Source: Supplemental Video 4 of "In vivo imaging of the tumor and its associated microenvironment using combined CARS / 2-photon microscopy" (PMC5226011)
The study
The authors combine CARS (a label-free method giving contrast from chemical bonds), 2-photon fluorescence and second harmonic generation (SHG) to image mouse tumors, both freshly removed and in living animals.

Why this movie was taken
It belongs to a set of time-lapse series (Videos 4-6) of blood vessels in squamous cell carcinoma (SCC) tumors, filmed in live mice through dorsal skinfold optical windows. The matching figure legend gives CARS at 2,930 cm-1 in red (this shows unlabeled cells, including red blood cells), GFP-labeled SCC cancer cells in green, and SHG from collagen in cyan; this color key is assumed to apply here. Single panel, 40 frames. Scale bar 30 µm. A color bar marked Time is at lower right, probably for coloring cell tracks by time; the clock beside it is cut off and the frame interval is not known. Breathing and other mouse movement can cause flickering across parts of the image.

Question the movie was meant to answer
Can unlabeled red blood cells be followed in tumor vessels of a live mouse, and how do they move in the vessels in view?

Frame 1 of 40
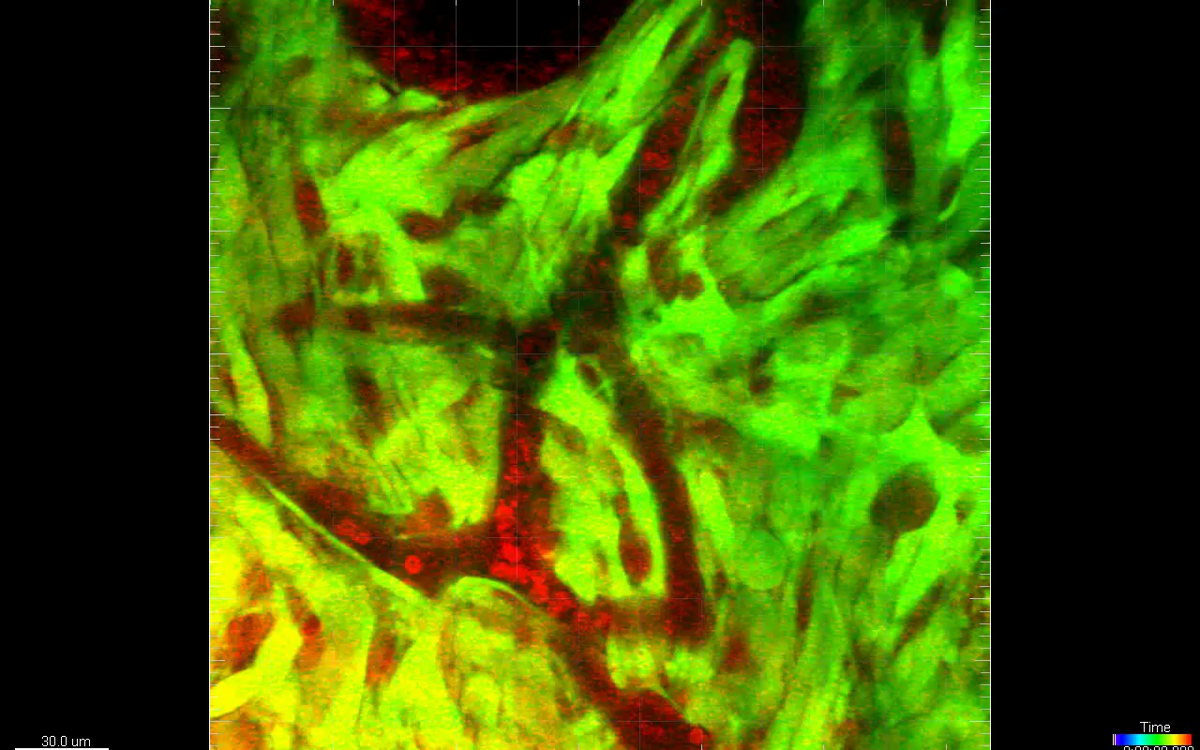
A squamous cell carcinoma is being fed here by a branching microvascular network in a live mouse. GFP-expressing cancer cells, many of them elongated, pack closely around GFP-free channels roughly 10-20 µm wide, which are the vessel lumens. Smaller GFP-negative profiles among the tumor cells are probably host stromal or immune cells, or small vessels cut in cross-section.

Red cells need no dye: CARS at 2,930 cm-1 detects C-H bonds, and their dense hemoglobin stands out against watery plasma. In normal capillary beds, pressure differences drive red cells through in an orderly way, delivering oxygen. Tumor vessels are often irregular and leaky, so flow can be uneven, slow, intermittent or even reversed. The movie asks whether individual cells can be followed through these branches.

At this moment red cells are unevenly distributed. They crowd the lower part of the central connecting vessel and the junction below it, while a lone ring-shaped cell, consistent with a biconcave disc seen face-on, sits in the adjoining branch. Other segments show only weak, grainy signal, from sparse cells, cells passing too fast to be scanned sharply, or a lumen out of focus. The crisp outlines at the junction suggest slow or stalled cells, but one frame cannot establish speed or direction.

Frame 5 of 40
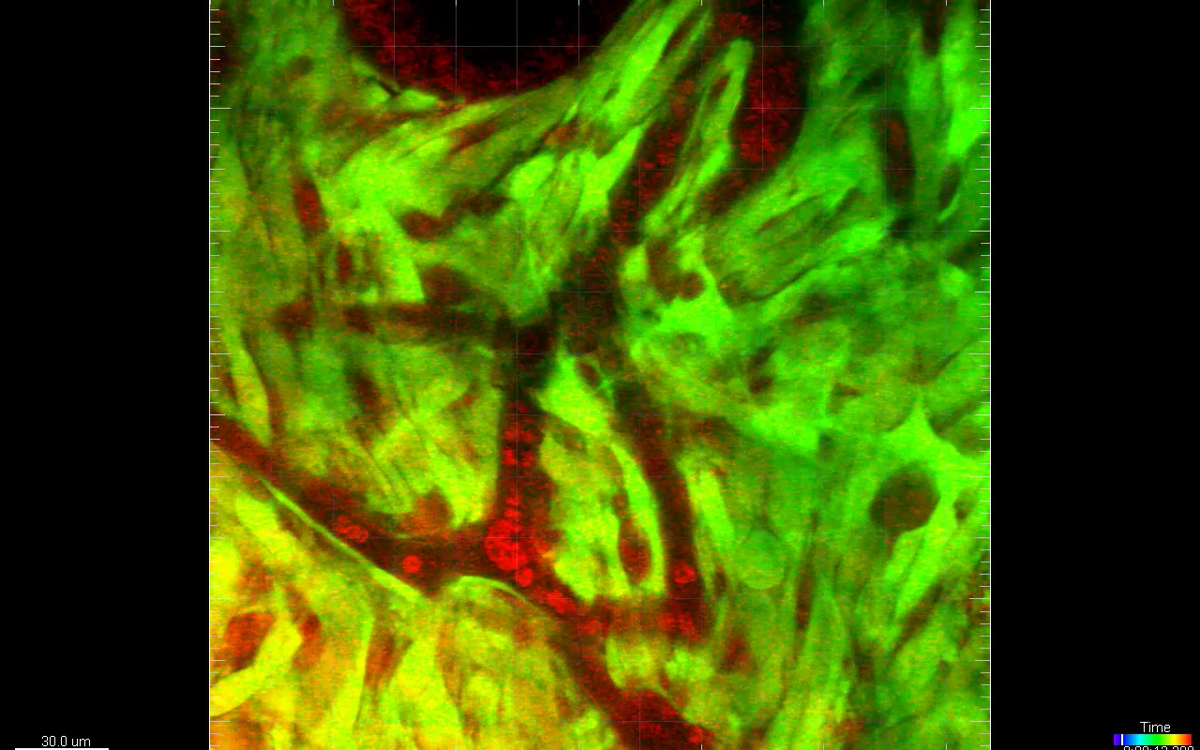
Flow through this network differs from branch to branch: one branch is stalled while its neighbor passes a steady stream of red cells. In the branch left of the junction, the ring-shaped cell and the small group farther along it hold their places to within a fraction of a micrometer, about 13 s in all if the clipped clock is read correctly. Probably almost no pressure difference drives plasma along this segment, though cells stuck to the wall or a plug out of view would look the same.

Red cells in the central vessel move down to the junction, around its turn and out through the opposite branch. The cell pattern matches from frame to frame when shifted along the vessel, giving about 2.3 µm/s in the central vessel and the exit, so the junction's crisp outlines mark slow cells, not stalled ones. The junction stays crowded while the exit file thins and the column above breaks into separate cells.

In the right-hand vessel a ring-shaped cell comes into focus and drifts toward the lower bend, roughly 13 µm at about 1 µm/s. Both moving vessels therefore carry blood far more slowly than normal capillaries do.

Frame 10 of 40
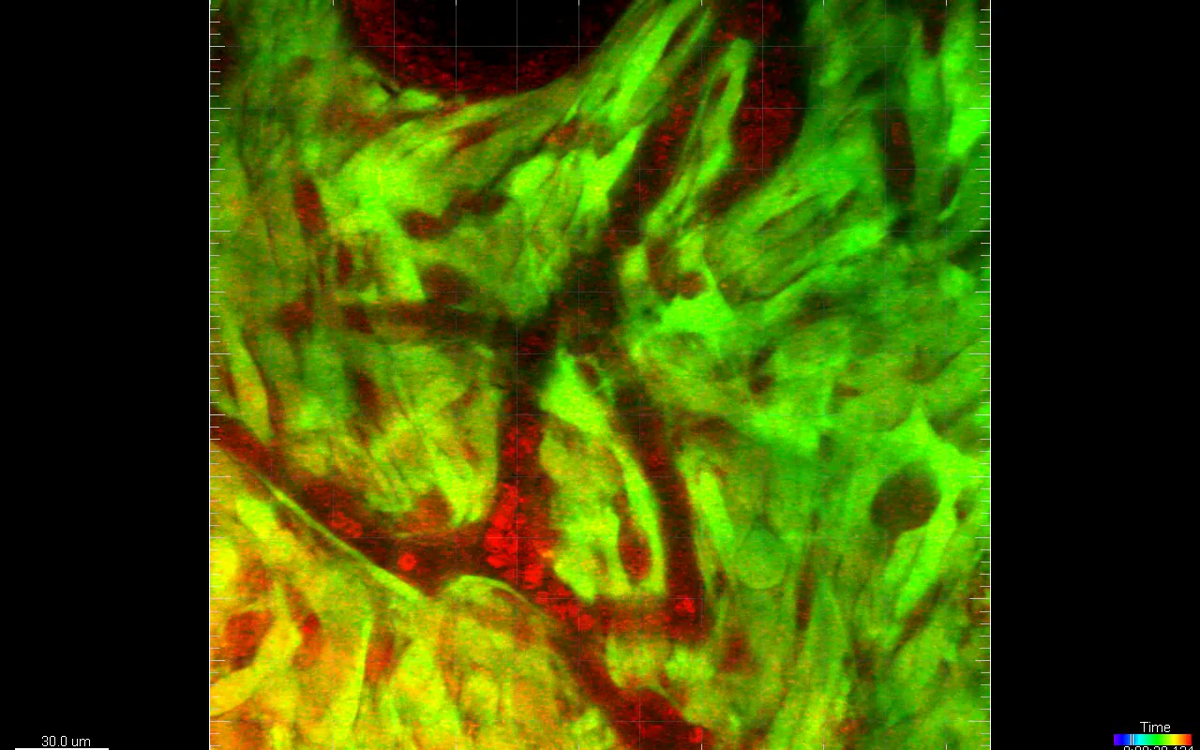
Blood now slows together along the whole moving path, which suggests that a shared driving pressure has fallen. In the right-hand vessel the ring-shaped cell moves a little closer to the bend in each frame, covering roughly 9 µm in about 17 s by the clipped clock, or some 0.5 µm/s, half its earlier pace. In the central vessel and its exit, red cells drop to about 1.4-1.6 µm/s. A single cell can be followed out of the junction, traveling about 20 µm down the exit in roughly 13 s. Red cells in mouse brain capillaries typically travel at 400-1,400 µm/s [PMC7758475], so even the busiest vessel here is close to standing still.

The left branch remains nearly stagnant, its lone cell and small group creeping only 1-2 µm, both away from the junction, as if a trace of plasma still seeps into it. In contrast, the rounded cluster at the junction breaks up, and by now the crowd reaches farther up the central vessel along the wall nearer the stalled branch. Cells round the turn only slightly slower than they move in the column above, so much of this apparent crowd is probably cells coming into sharper focus rather than cells held back.

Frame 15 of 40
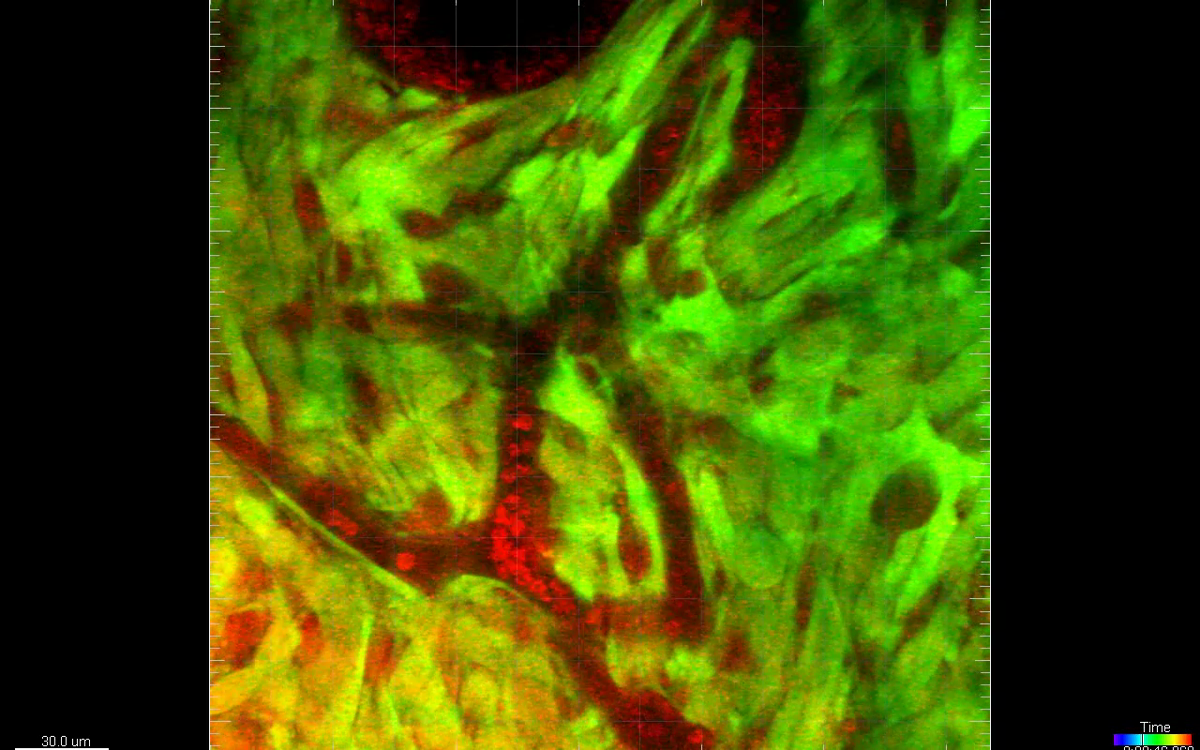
Single red cells can be followed out of the junction, confirming that the central vessel feeds the branch opposite the stalled one. A lone cell just beyond the junction steps about 5 µm farther along the exit in each frame, covering roughly 20 µm in 13 s, or 1.5 µm/s. Cells in the central vessel, at the turn and in the exit all travel at close to that pace, so flow through this path is steady and continuous. The upper edge of the packed group retreats toward the junction, roughly 13 µm in 10 s by the clipped clock. More cells then appear behind it, and by now they form a loose file feeding a curved band that bends into the exit.

The crowd ends abruptly at the left branch, whose lone cell and small group again shift by only about 1 µm. With almost no flow drawing plasma that way, red cells bypass this branch, so it probably receives little fresh oxygen.

In the right-hand vessel, the tracked ring-shaped cell reaches the bend and loses its outline, perhaps by turning or leaving focus; its exit is not resolved.

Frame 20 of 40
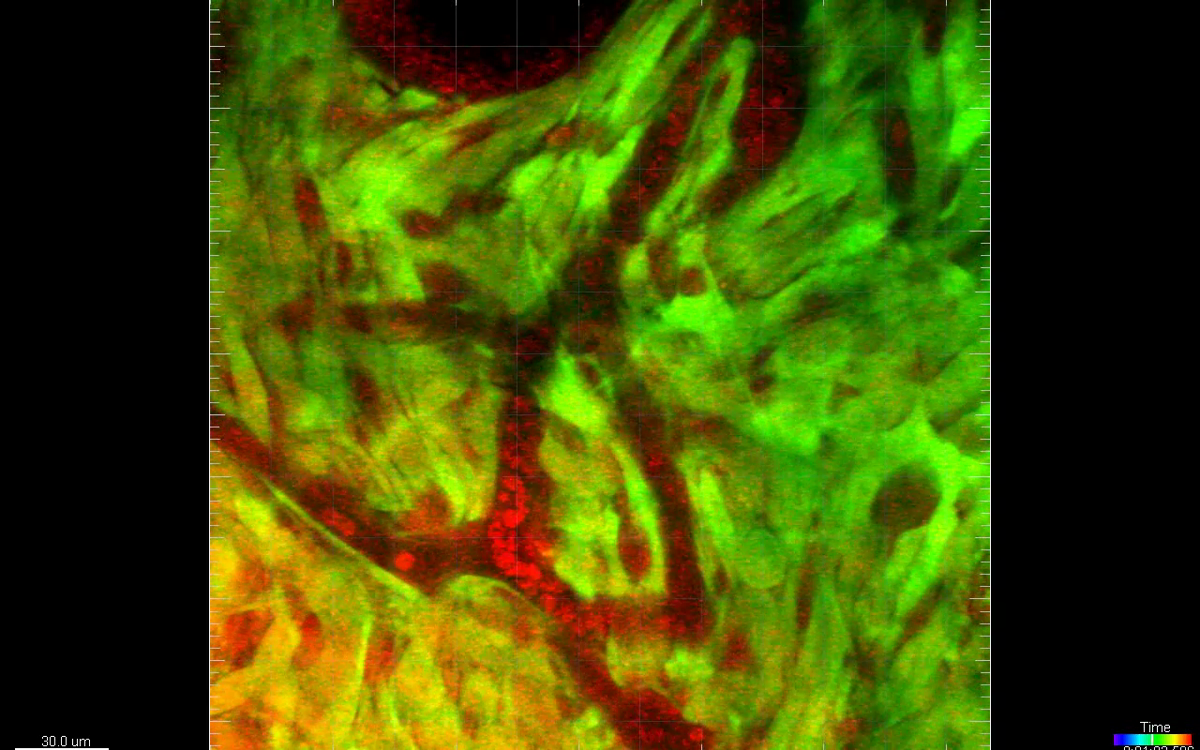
The central vessel keeps delivering red cells to the junction about as fast as they leave, so the crowd persists although its members change. Over about 17 s by the clipped clock, the loose file above it fills in: a small cluster appears upstream, separated by a gap from the packed group below, and by now the two have merged into a nearly continuous column. Cells move down this column, around the turn and into the exit at about 1.6-1.8 µm/s, arriving in uneven groups.

Red cells leaving the junction continue through the short link to the right-hand vessel's bend, where the cell pattern advances at about 1.5 µm/s. New, faint cells in the right-hand vessel also drift down toward this bend. The two streams therefore converge there, and since cells disappear at the bend they probably drain through a vessel that leaves the focal plane. The lower vessel is an unlikely outlet: its lone red cell near the far end has stayed within about 2 µm since the start.

The left branch remains stagnant: its lone cell and small group hold their places right beside this turnover.

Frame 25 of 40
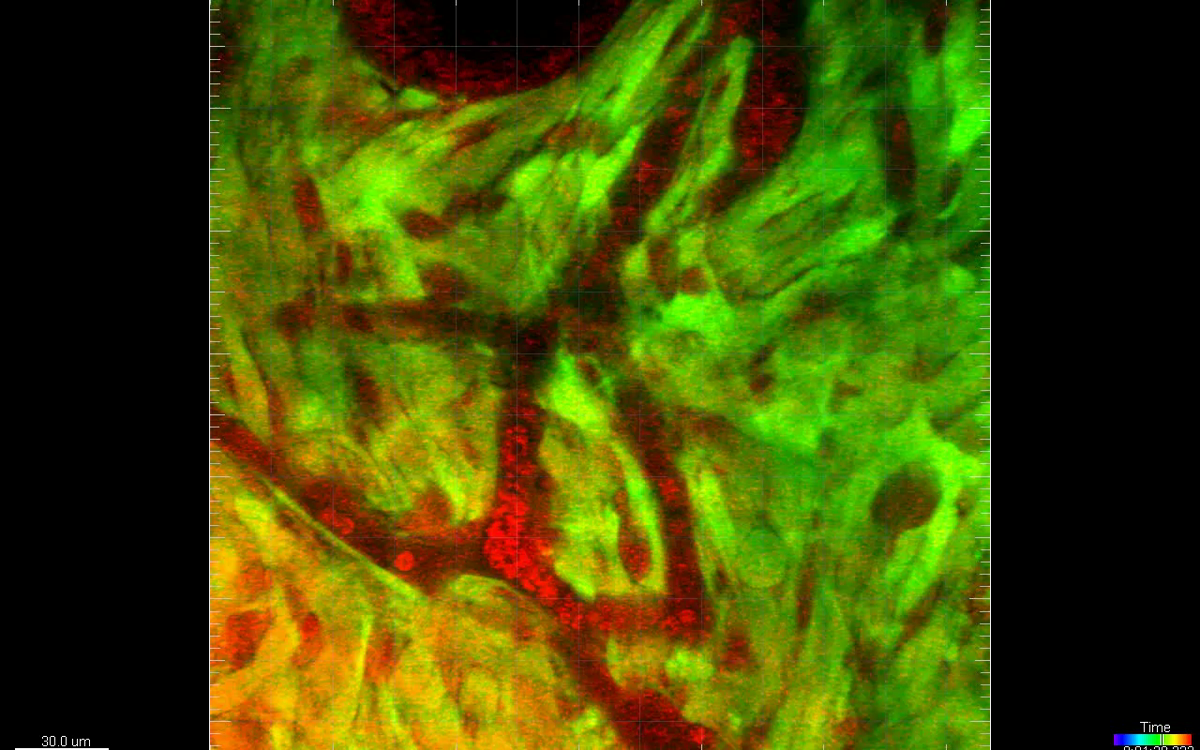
A denser stretch of red cells now passes through the junction without slowing the stream. Over about 17 s by the clipped clock, the curved band at the junction thickens into a compact, rounded mass of cells, and the column feeding it stays nearly continuous well up the central vessel. The exit file fills at the same time, and cells move at about 1.8-2.1 µm/s along the column, turn and exit, slightly faster than before. The mass therefore probably reflects richer supply from upstream rather than a growing blockage, although more cells settling into the focal plane would add to it. Its shape changes between frames, so it is not a fixed clot.

The crowd presses against the mouth of the left branch without entering, and that branch's lone cell and small group still hold their places, so local crowding creates no detectable flow into it.

In the right-hand vessel a fresh cell with a fainter one ahead of it comes into focus and drifts toward the bend at about 0.6-0.7 µm/s. This vessel moves more slowly than the central one and carries far fewer cells. Where vessels split, the branch with the faster flow is known to take a disproportionate share of red cells [PMC4735796].

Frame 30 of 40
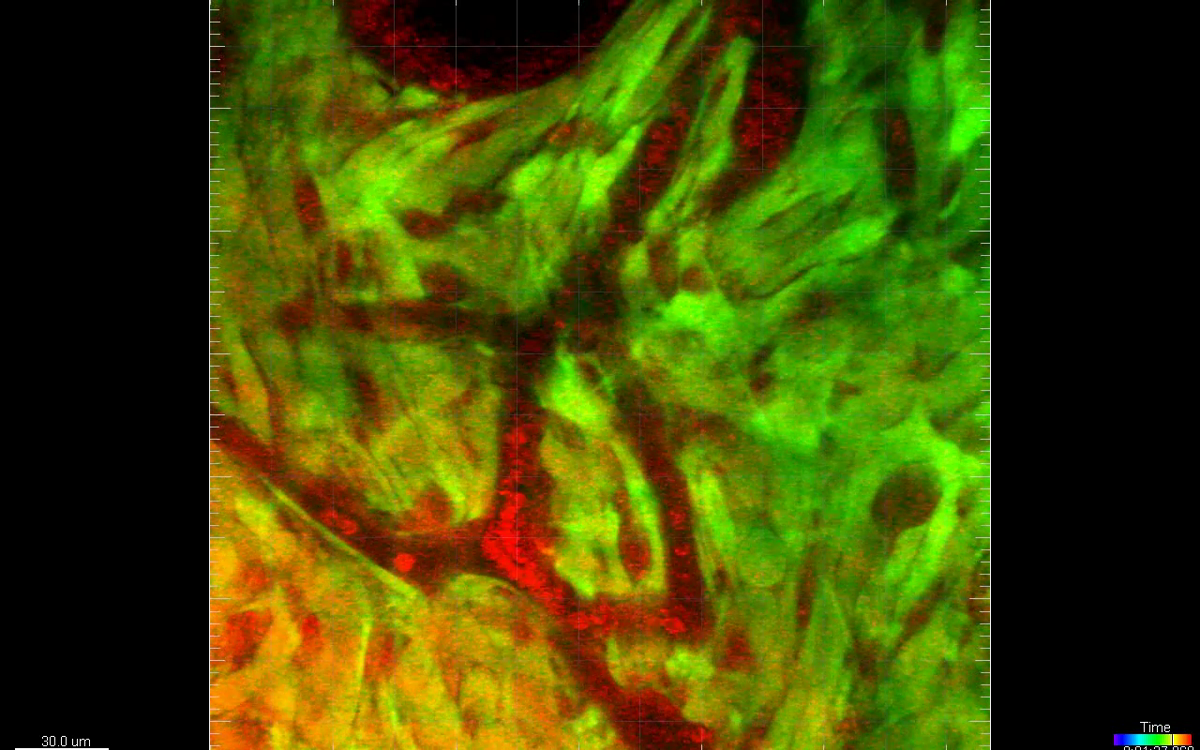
Blood along the central path now runs at its fastest since the start, about 2.4-2.6 µm/s from the column through the turn, exit and link, so the red cells that had piled into a rounded mass move on as a narrower, curved band. The rise appears in all these segments together, which fits a shared increase in driving pressure better than a local change at the turn. Over about 17 s by the clipped clock, the mass keeps reshaping and then slims along the wall beside the stalled branch, while cells still feed it from the column above. Individual outlines merge within the band, perhaps because cells turn edge-on or stack loosely, as red cells are known to do at low shear; scan blur could look similar.

The link to the right-hand vessel's bend changes occupants as cells from the junction pass along it. In the right-hand vessel, the same pair of cells keeps drifting toward the bend, the brighter one covering about 8 µm at 0.5 µm/s, so this vessel does not share the faster flow.

The left branch still holds its lone cell and small group in place, so its stasis outlasts both the filling and the thinning of the crowd at its mouth.

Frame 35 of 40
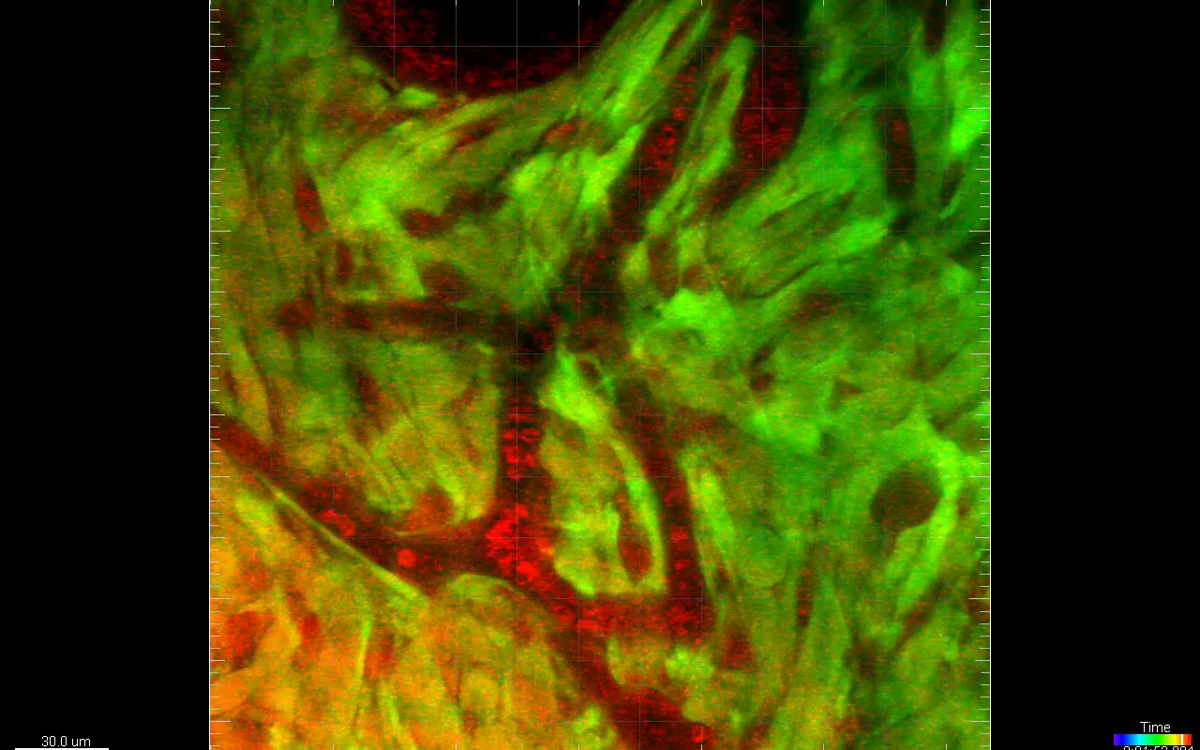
Red cells still come down the central vessel in bursts, with a cell-poor stretch of plasma between one group and the next. Over about 17 s by the clipped clock, the continuous column first drains toward the junction. A fresh cluster then appears upstream, separated by a gap, and its lower edge advances about 13 µm in 7 s as it spreads into a loose file. Cells probably divide unevenly at the branch point above, or leave it in clumps, though brief focus changes could exaggerate the gaps. Flow along the path has eased back to about 1.4-1.8 µm/s.

At the junction, the narrow band re-gathers into a broader cluster and then shrinks, while the exit file thins and breaks up as the plasma-rich stretch follows it through. Cells slow only a little at the turn, so the changing crowd mainly mirrors what the central vessel delivers.

The stalled branch keeps its lone cell and small group in place, so these bursts still drive no detectable flow into it. In the right-hand vessel the pair of cells creeps on toward the bend at about 0.4 µm/s, while cells arriving through the link lose their outlines at the bend itself.

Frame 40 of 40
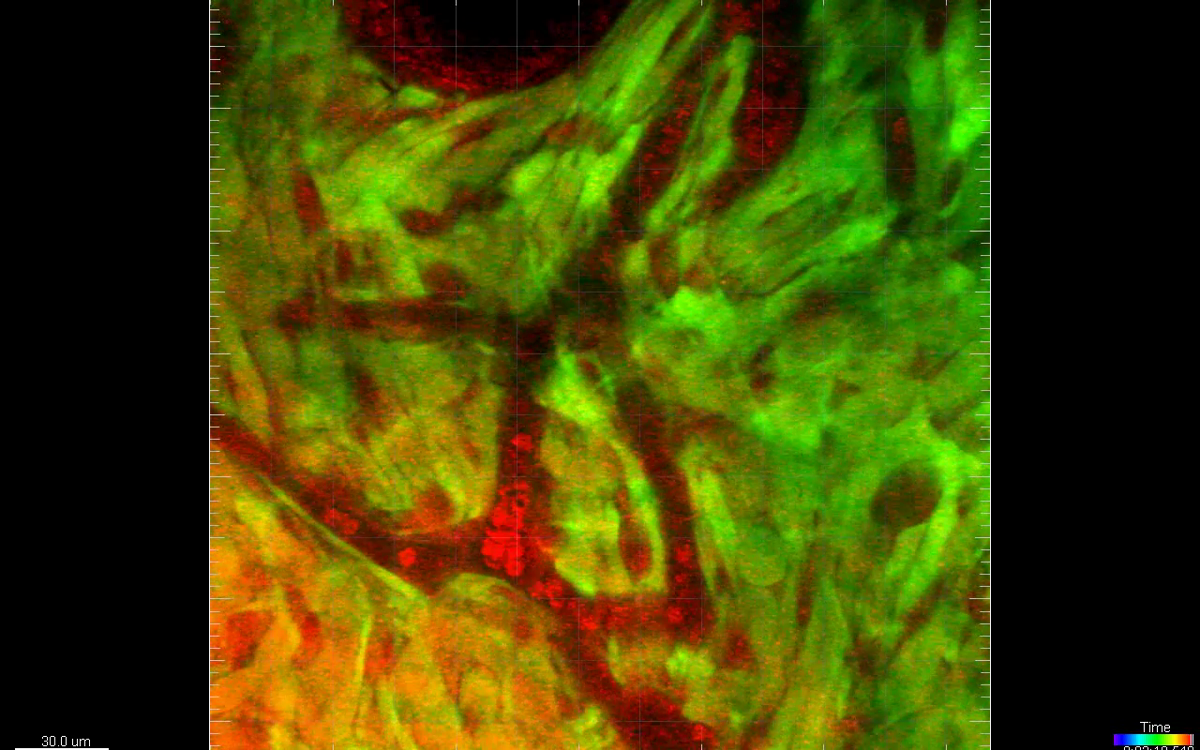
The central vessel hands another group of red cells down to the junction, the clearest downward movement in the movie. Over about 17 s by the clipped clock, the old junction cluster shrinks and separate cells appear in the exit, while the upstream group closes the gap, merges and packs into its place. Cells move at about 1.8-2.0 µm/s through column, turn and exit, and the group's trailing edge descends more than 20 µm. A lone cell follows behind a new plasma gap, stepping about 8 µm down in the last interval between scans. The crowd therefore re-forms because new groups arrive, not because cells are trapped at the turn.

In the right-hand vessel, the ring-shaped cell followed since about frame 20 creeps another 6 µm toward the bend, now at less than 0.4 µm/s. Cells in the link continue toward the same bend, where both streams meet and vanish from the focal plane.

The left branch's cells stay essentially in place to the end. Unlabeled red cells can therefore be followed singly where flow is nearly stopped, and over several scans in the central path as well. Adjoining branches of this tumor network clearly differ in perfusion, so oxygen delivery probably does too.

